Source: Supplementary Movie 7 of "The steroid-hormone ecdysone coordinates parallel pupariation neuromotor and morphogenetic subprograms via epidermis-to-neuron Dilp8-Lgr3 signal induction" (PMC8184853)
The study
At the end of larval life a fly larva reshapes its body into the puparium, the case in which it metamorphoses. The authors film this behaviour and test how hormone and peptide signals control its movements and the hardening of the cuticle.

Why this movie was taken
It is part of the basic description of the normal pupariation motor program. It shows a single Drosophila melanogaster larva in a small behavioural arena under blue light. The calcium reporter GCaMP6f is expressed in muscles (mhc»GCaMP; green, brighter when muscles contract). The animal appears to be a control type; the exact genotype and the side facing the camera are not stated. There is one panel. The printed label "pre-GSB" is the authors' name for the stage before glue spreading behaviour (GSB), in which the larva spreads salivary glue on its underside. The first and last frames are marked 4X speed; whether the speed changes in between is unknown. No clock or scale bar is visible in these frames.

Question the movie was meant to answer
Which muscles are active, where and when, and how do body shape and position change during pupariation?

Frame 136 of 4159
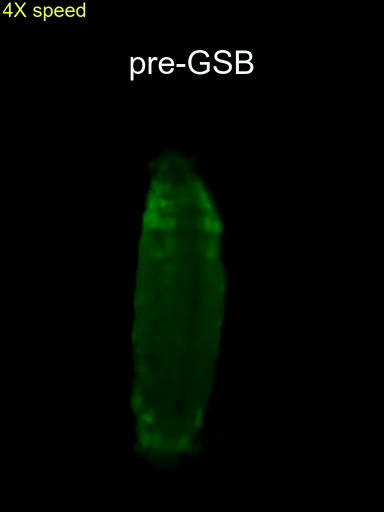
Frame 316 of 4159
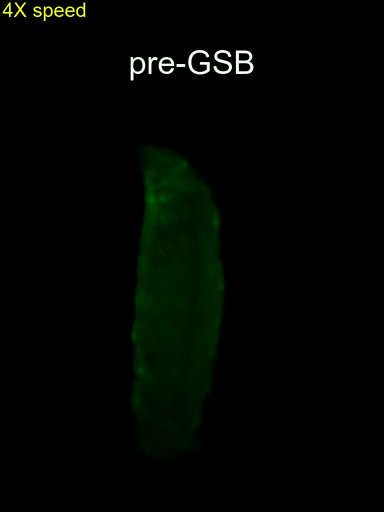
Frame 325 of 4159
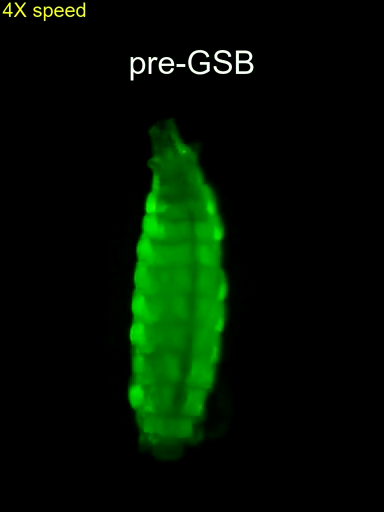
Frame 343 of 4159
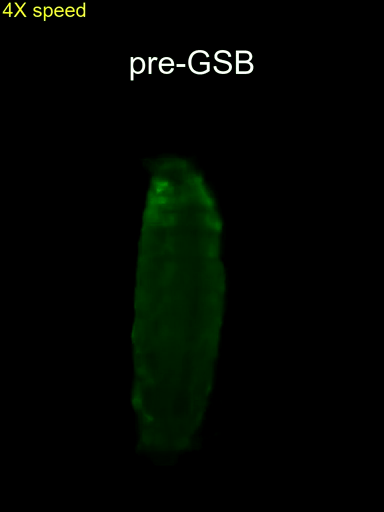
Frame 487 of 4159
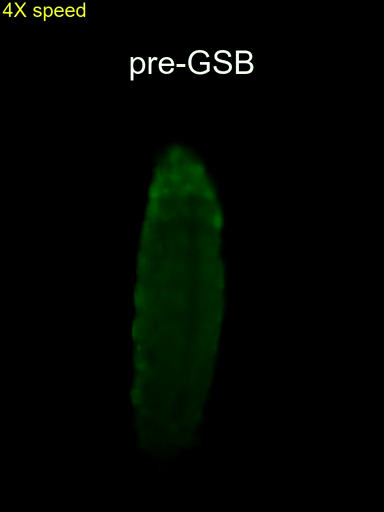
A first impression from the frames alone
Contraction rhythm speeds up almost steadily into glue spreading, restarts near the same period, then slows. My notes place whole-body contraction peaks near 127, 330, 505, 659, 800, 904, 995, 1058 and 1121, so intervals shrink from about 200 to 65 frames before the switch to glue spreading near 1163. The first post-spreading pulses come about 65 and 75 frames apart, then slow to about 100-105, and much later quicken to 55-65. The near match of period on both sides of the episode suggests one oscillator that is interrupted and then slowed, rather than two separate programs. A rising drive that triggers the switch past a threshold is a guess from one animal. The background describes stages but not this rate trajectory.

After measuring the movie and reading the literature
Squeezes quicken before a larva spreads glue
In one filmed fly larva the whole-body squeezes came closer and closer together until glue spreading began, but neither of two other filmed larvae showed this steady quickening, and whether a single rhythm runs through glue spreading has not been tested.

Two tests came first. Steady quickening was sought in other movies and failed in 2 of 2 (Movies 3 and 6). Whether one rhythm spans glue spreading (GSB) cannot be tested here: it needs nerve recordings and timestamps in many larvae.

Before a fly larva spreads glue under itself, it squeezes its whole body several times. In this movie the squeezes come faster and faster until GSB. I recovered all nine; intervals fall from 203 to 63 frames. The speed label is constant and no sampled frames repeat. With 10 fps recording and assumed 10 fps playback, the rates are near published ones, so editing is an unlikely cause in this part. The first pulses after GSB are 63 and 77 frames apart, then about 100 for three intervals, then 75-100, and later about 55-65.

Other larvae behave differently. In Movie 3 strong squeezes are spaced 105, 245, 294, 322, 406, 350, 504, 315, 238 frames. Movie 6 gives 320, 392, 304, 156, then a weak stretch. Both shorten late but neither steadily, and both still spread glue. So steady quickening is not needed for GSB. Movie 8 shows only slight slowing after GSB.

The single-rhythm idea stays open. I first argued that pulses before and after GSB differ in kind. A stricter measure narrowed that: all nine squeezes end fast (0-7 frames), but so do the first two pulses after GSB; slow fading (21-35 frames) starts with the third. The lateral muscle bias also begins before GSB, in the last three squeezes (1.24-1.30, against 1.07-1.17 earlier and 1.27-1.38 after) with no saturation. This likeness fits a continuing rhythm but comes from one animal, and does not show a shared generator.

The paper already plots the trajectory. Supplementary Fig. 5 gives the period of each consecutive squeeze per larva. By eye, about 8 of 14 dilp8 controls end clearly shorter than they began, about 2 of 14 fall nearly steadily, and the rest are flat, humped or rising; Lgr3 controls are mixed. Fig. 4c and Supplementary Figs. 4, 6, 8 and 11 show traces. I found no statement of acceleration in the text. In dilp8 mutants, alpha-methyldopa shortens the period, yet 0 of 29 switch to GSB; their period stays longer than in controls, so this does not settle the threshold idea.

Verdict: an accurate observation of a tidy example of a variable trend already plotted by the authors. Cause is untested. The nearest other paper opened, on pupal ecdysis, studies a different behaviour.

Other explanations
1. One rhythm continues across GSB and later slows (the reader's idea): about 15%, untested. Needed test: recording of the central rhythm during GSB, and phase across GSB in many larvae; cannot be run here. For: last two pre-GSB intervals 63, 63 and first post-GSB interval 63; the last three pre-GSB squeezes and first two post-GSB pulses share fast fall (7 frames) and lateral bias (1.24-1.38). My earlier argument that pulses before and after GSB differ in kind failed this check: slow decay begins only at the third post-GSB pulse. Against: in Movie 8 the visible peaks before GSB are 24 and 48 frames apart and post-GSB ones 66-78 (only three early peaks); a matching period does not prove a shared generator.

2. A rising contraction rate triggers GSB: about 4%. Needed test: does interval or slope predict GSB onset? Not possible with these movies. Against: Movie 3 strong-squeeze intervals are 105, 245, 294, 322, 406, 350, 504, 315, 238 (rho +0.35, p 0.36) and it still reaches GSB near 3335; Movie 6 too enters from weak, widely spaced activity. alpha-Methyldopa shortens period in dilp8 mutants but 0 of 29 switch to GSB; their period stays longer than controls, so this is not decisive. The authors' threshold is morphogenetic, not a contraction rate.

3. Playback or splice artefact before frame 1800: about 1%; not fully excluded without timestamps.

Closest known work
PMC8184853 (source, opened): same behaviour and reporter; plots each pre-GSB interval per larva. What is left as new: only words for the trend, and the likeness of the last squeezes before and first pulses after GSB, seen in one animal.
PMC8331185 (opened, passages): muscle calcium in pupal ecdysis, with phase-specific oscillation amplitude and frequency. Same type of question; different behaviour, about 12 h later.
PMC8716061 and PMC4581697 (not opened, openings only): peptide control of ecdysis phases. Five searches returned no other measurement of pre-GSB intervals; older Sarcophaga recordings may lie outside this search.

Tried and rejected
Counting 71, 267 and 428 as squeezes: rejected on viewing. My first decay measure gave a false 336-frame fall at 1422 from a baseline shift and overstated the difference across GSB; redone with local baselines. The mean lateral/medial ratio of a check also overlapped (1.15 at 995, 1.13 at 1800). Movie 3: first wide crop contaminated by labels, redone on the body. The same measure also finds weak peaks at 3025 and 3144, intervals about 259 and 119 from 2766, so a late shortening exists there, but no steady one. Movie 6 (glue plus muscle signal): 105, 425, 817, 1121, 1277 then low peaks, intervals 320, 392, 304, 156: late shortening, not steady, followed by a long weak stretch to GSB near 1800. Movie 5: no usable rhythm. Movie 4: white light, several larvae, 10X then 60X, no muscle signal; not usable. Movie 8 begins too late for a pre-GSB series.

